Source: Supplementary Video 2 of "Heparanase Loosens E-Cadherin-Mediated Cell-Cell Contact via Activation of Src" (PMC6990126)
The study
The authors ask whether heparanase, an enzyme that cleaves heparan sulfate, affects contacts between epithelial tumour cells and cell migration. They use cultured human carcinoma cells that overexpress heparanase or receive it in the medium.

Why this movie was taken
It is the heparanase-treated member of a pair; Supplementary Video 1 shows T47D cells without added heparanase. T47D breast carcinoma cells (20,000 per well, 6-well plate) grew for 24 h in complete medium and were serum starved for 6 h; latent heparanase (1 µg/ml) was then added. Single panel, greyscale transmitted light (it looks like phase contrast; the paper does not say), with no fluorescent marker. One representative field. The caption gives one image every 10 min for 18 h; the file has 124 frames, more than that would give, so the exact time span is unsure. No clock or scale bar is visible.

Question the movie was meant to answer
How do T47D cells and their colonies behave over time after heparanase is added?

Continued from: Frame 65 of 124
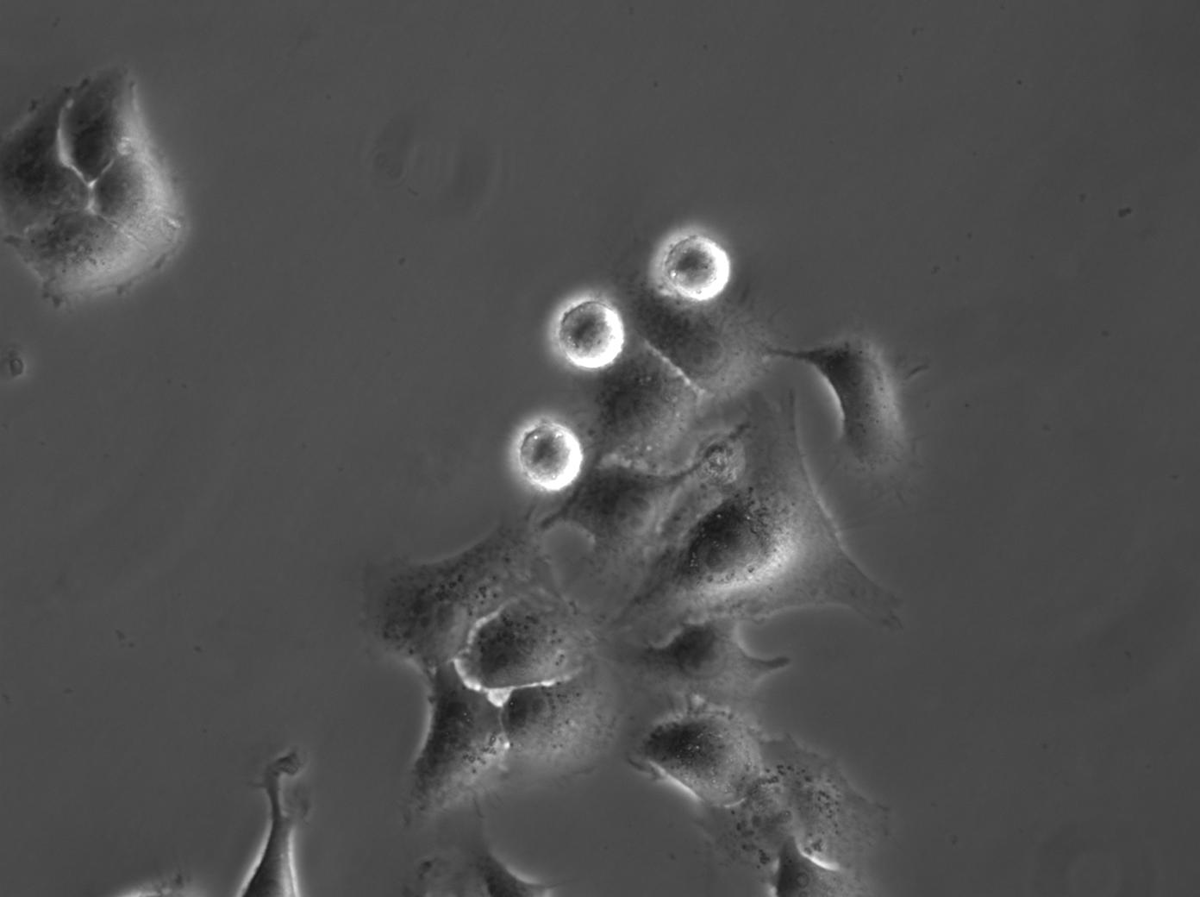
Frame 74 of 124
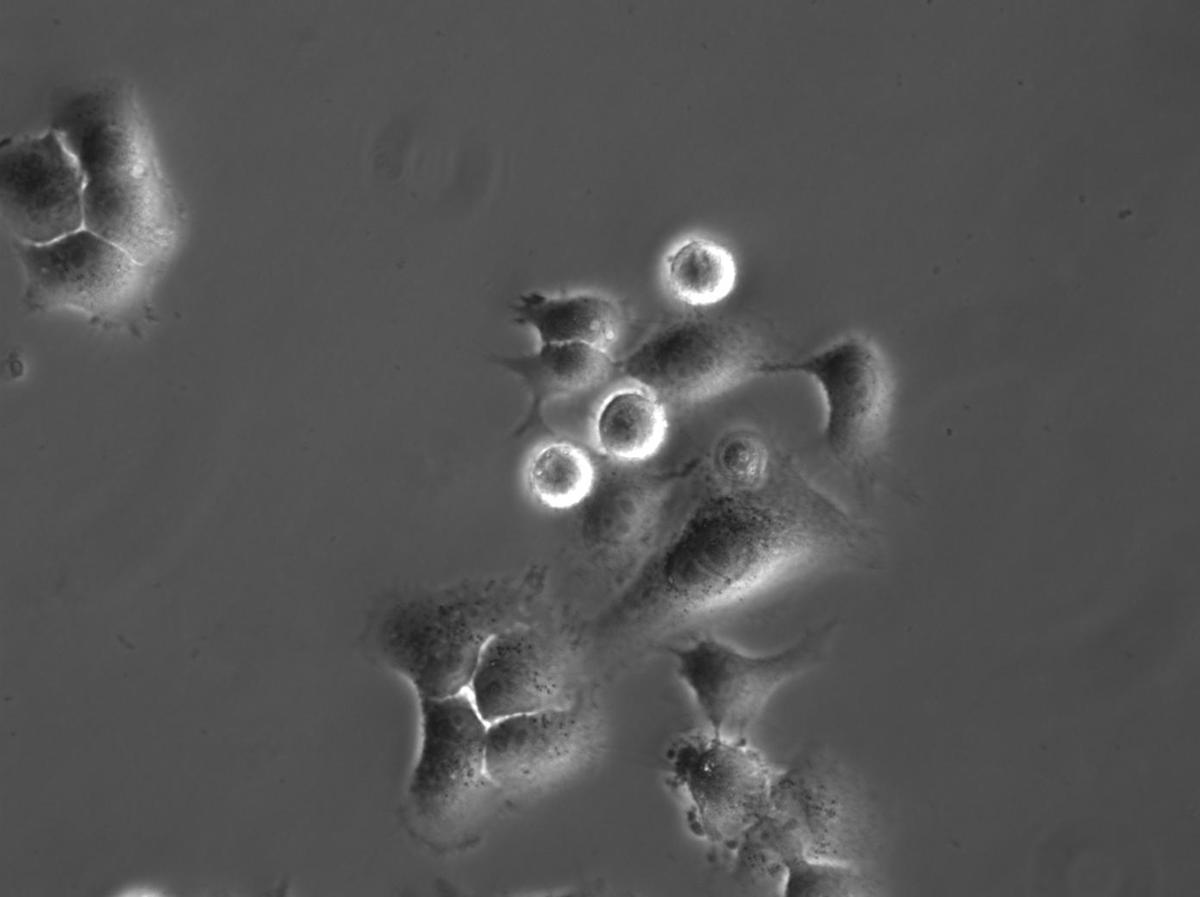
Mitosis continues to travel through the upper flank, and one of the three rounded cells now confirms that reading. The middle one erupts into blebbing lobes at frame 72, is two bodies by 73, and by frame 74 its daughters have flattened with a sharp border between them and spiky outer processes, so they respread and stay apposed at once. The spread cell beneath it rounds between frames 71 and 73, probably entering mitosis as its bright border with a neighbour disappears. The other two spheres remain undivided; the topmost has been round for about 13 frames, perhaps from a slow or arrested mitosis.

The taut link between this flank and the four-cell group is last clear at frame 72 and gone at 73, so the island is separating there, probably through contractile pulling on a thin contact. The four cells themselves keep their bright seams, and the outlying cell keeps its tether. In the lower colony, whose margin has carried blebs on and off since the first frames, the cell nearest the island blebs heavily from frame 73. This shows strong cortical contraction; early death is possible but less likely given that history. Loosening remains selective, and heparanase's role unresolved.

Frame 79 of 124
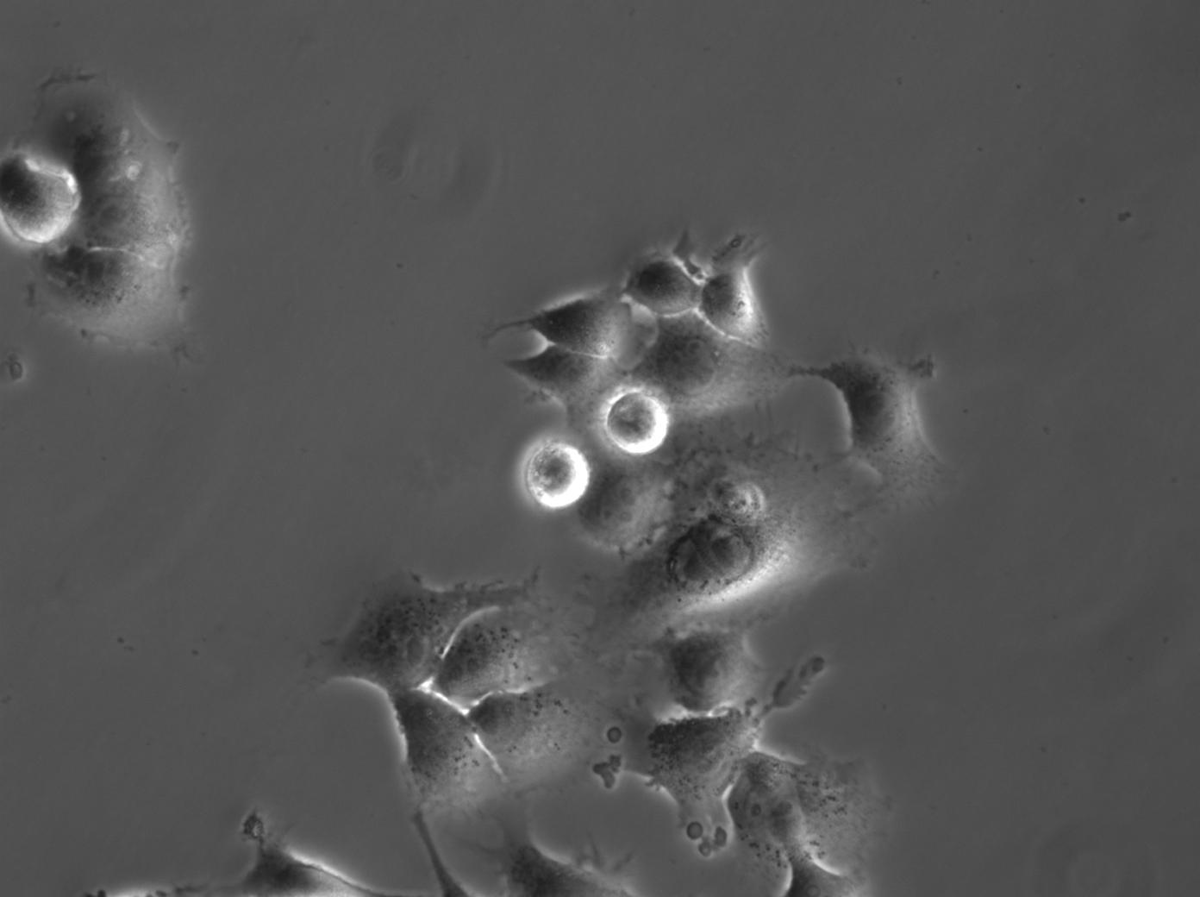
The topmost sphere finally divides, so its mitosis was slow rather than arrested. It elongates and blebs at frame 76, becomes two cells by 77, and by 79 the daughters have flattened against the cell below, with sharp borders and spiky outer processes. As with the neighbouring daughter pair, re-adhesion to the dish and renewed apposition proceed together. The other two spheres remain undivided.

In the upper-left colony, the bright junctions widen unevenly at frame 78, and one cell is haloed and round by 79. This is probably mitotic rounding peeling it from its neighbours, though detachment is possible.

The blebbing cell near the lower colony spreads into an angular shape with a bright border to its neighbour, weakening the early-death reading; a few round bodies remain beside it, perhaps shed blebs. Elongated cells also enter from the lower edge, one reaching a thin process toward the still-joined four-cell group. Contacts are lost and remade together; heparanase's contribution still needs the control.

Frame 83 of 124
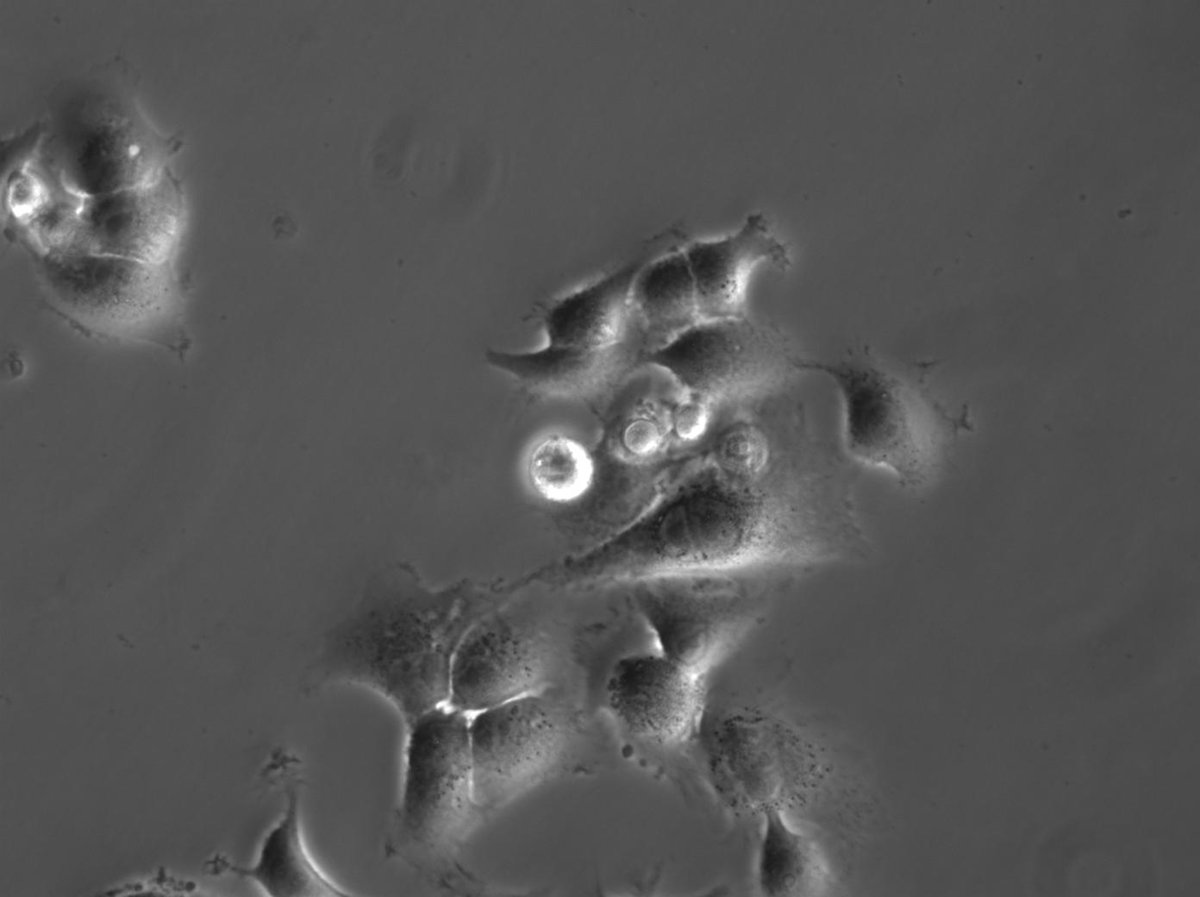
Two more rounded cells complete mitosis, and their daughters are returning to the colonies. The upper-flank sphere beneath the daughter pairs becomes two blebbing lobes at frame 82 and begins to flatten by 83, with round blebs still on the surface. The haloed cell in the upper-left colony also breaks into lobes at 82, then settles among neighbours with bright borders, so division now fits better than detachment. Only one sphere stays undivided.

Cohesion is partly rebuilding: the two earlier daughter pairs line up in a continuous row, probably as new junctions mature. The broad-lamella cell now draws out a long taper that reaches the four-cell group by 83, so the gap that opened at frame 73 is bridged again, by a different cell. It shows two abutting nuclear outlines, as it has since frame 1, so if they come from a failed cytokinesis, that failure predates the movie.

Near the lower colony, the cell that had blebbed withdraws its arms and compacts, keeping its bright upper junction. The thin process from the lower edge to the four-cell group is withdrawn. Heparanase's contribution stays unresolved.

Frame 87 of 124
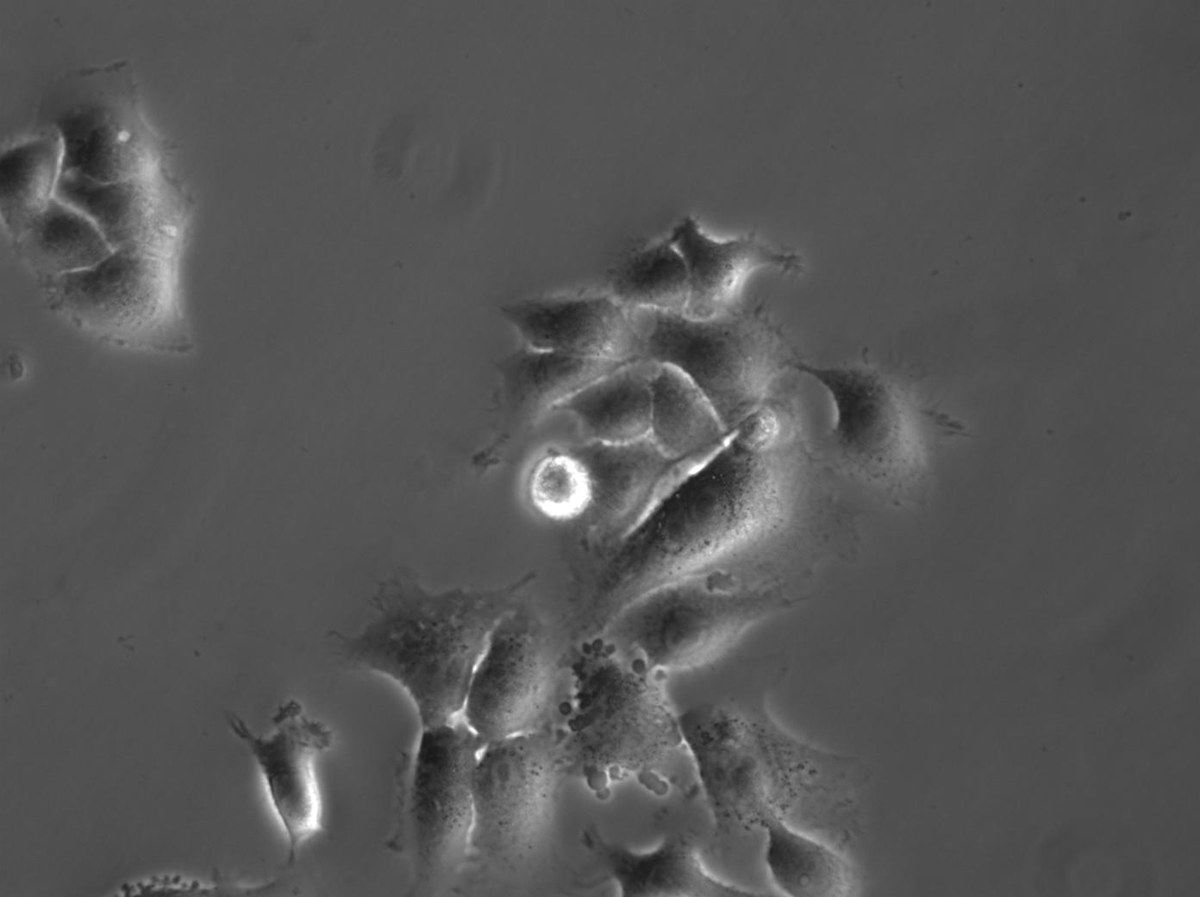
Post-mitotic cells are re-forming close contacts. The upper-flank lobes compact into two smooth bodies by frame 84, then flatten into polygonal cells sharing a thin, sharp border by 87. The upper-left daughters likewise fit back among neighbours. This is consistent with cadherin contacts recovering as the cortex relaxes, though phase contrast cannot show the proteins. The last sphere persists; its dark central band could be a metaphase plate, fitting prolonged mitosis.

The probably binucleate cell withdraws its taper from the four-cell group by 87, so the reconnection I described at 83 was brief. The bright strip on its inner side thickens, suggesting a raised edge or partial opening.

Near the lower colony, the compacted cell respreads at 84 with vigorous blebbing that continues through 87. Its upper neighbour elongates away, reducing their seam to a small contact. Recurrent blebbing without breakup favours high cortical contractility, but early death remains possible. Below, a star-shaped cell enters view and contracts, alone. Heparanase's contribution remains unresolved.

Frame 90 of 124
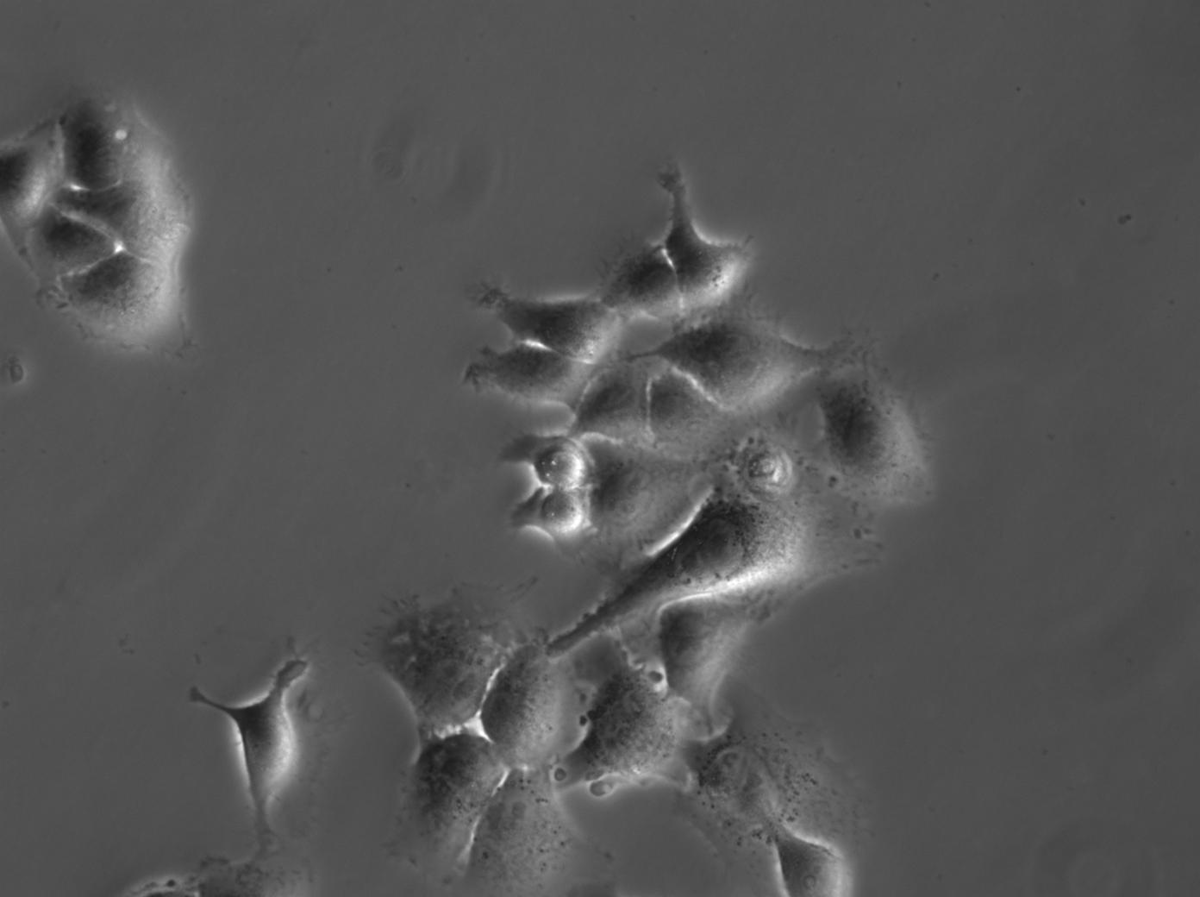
The last sphere on the upper flank divides, so all three neighbouring cells that rounded by frame 65 were in mitosis; this one stayed round for over 20 frames, slow but not arrested. Two blebbing lobes appear at frame 88, smooth into round daughters by 89, and by 90 sit side by side against the colony with flat, spiky processes gripping the dish.

The probably binucleate cell re-extends its taper at 88 and reaches the four-cell group by 89, so this link is made and withdrawn repeatedly. The bright strip on its inner side shortens, fitting a partial gap that reseals. The round, ringed body at its other end is the one that lay beside the long-rounded cell at the start and has been handed along between neighbours since. It therefore came from outside this cell, which fits a shed fragment or small dead cell held on or between the living ones, and makes a vacuole unlikely.

The clear space behind the outlying cell closes by 90, suggesting its single tether has become a broader contact. The blebbing cell smooths at 88, then blebs again while staying spread, which favours cycling contractility over death. Contacts are being rebuilt here; heparanase's share remains unresolved.

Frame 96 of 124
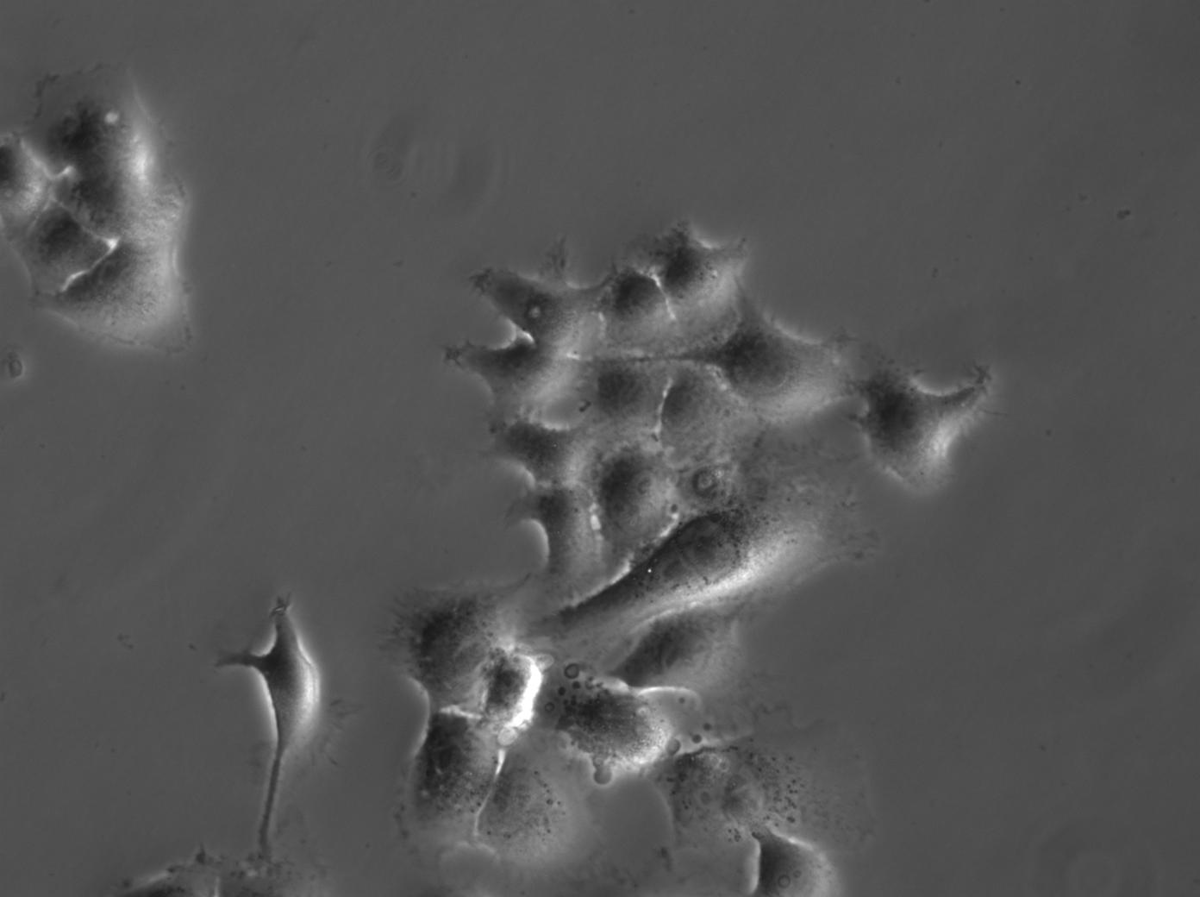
Mitosis has now reached the four-cell group that stayed joined throughout. Its inner upper cell is still polygonal at frame 93, then becomes a strongly haloed sphere by 94, probably as adhesions disassemble and cortical tension rises. It loses its circular outline by 96, but no two daughters are distinguishable yet. Its neighbours stay around it, so the group reshapes without scattering.

On the upper flank, the last daughters flatten by 92 with thin borders against each other and their neighbour, again rebuilding contacts soon after division. The outlying cell does the opposite: it pulls outward from 91 and extends a forked process, leaving only slender contact with the island. The broader contact I inferred at 90 was therefore brief.

The blebbing cell smooths and blebs again, further favouring cycling contractility over death. The probably binucleate cell likewise broadens, then re-forms its taper. Contact turnover remains local and reversible; heparanase's share is unresolved.

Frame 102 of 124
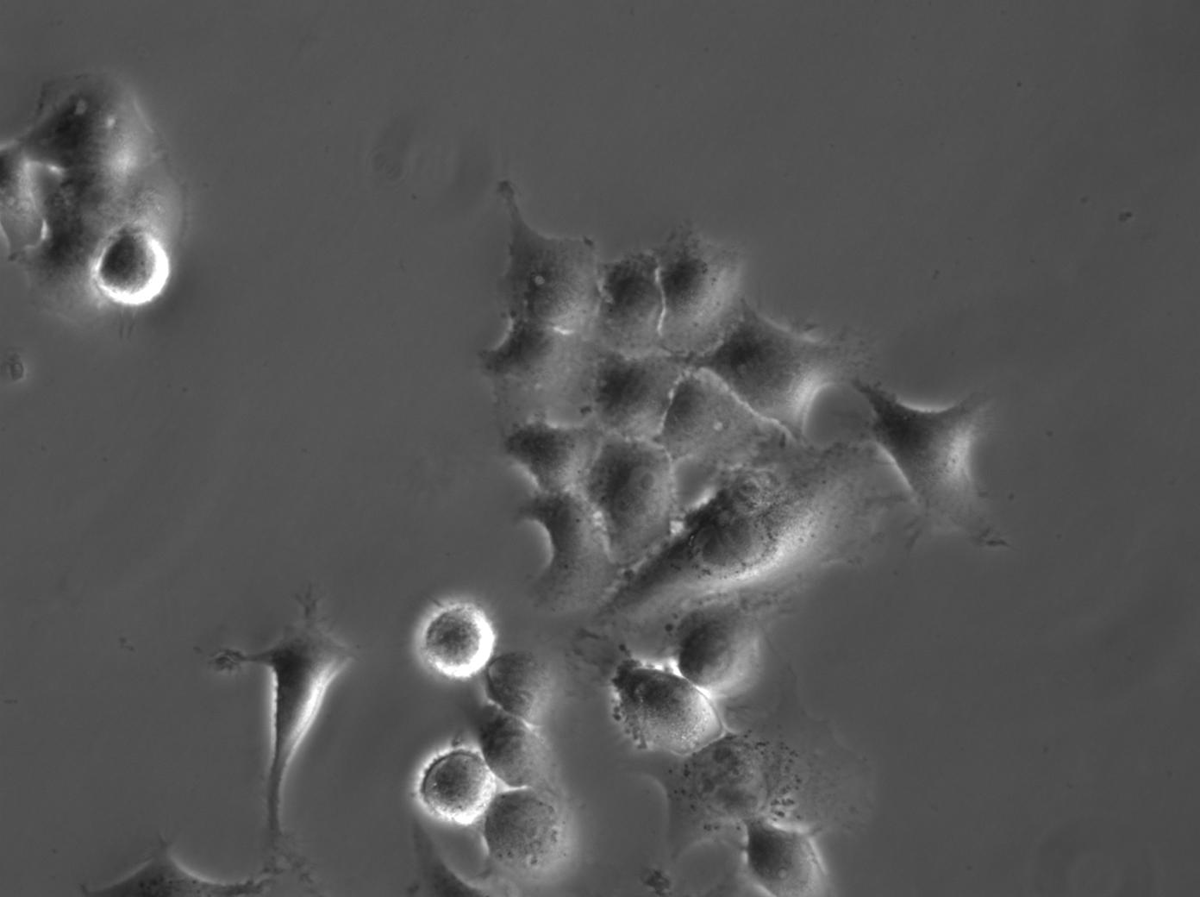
Mitosis is now sweeping through the four-cell group. Its inner cell, already losing its sphere at frame 96, splits into two lobes by 97. By 98 the daughters have flattened against each other, and they keep bright borders with their neighbours. The upper outer cell then tapers and becomes a haloed sphere by 101, ringed by fine processes that are probably retraction fibres. The lower outer cell draws to a point at 101 and is round at 102. Neither has divided, so mitosis is likely but unconfirmed.

This rounding strips away the spread margins and widens the gap to the main island, so some apparent loosening here comes from the cell cycle rather than scattering. A cell in the upper-left colony also rounds at 101.

The lone star-shaped cell touches the group at 100, then withdraws, probably probing by cycles of protrusion and contraction. The upper flank instead shows more continuous borders by 102, while the blebbing cell compacts against its neighbour. Heparanase's effect on division or cohesion still needs the control.

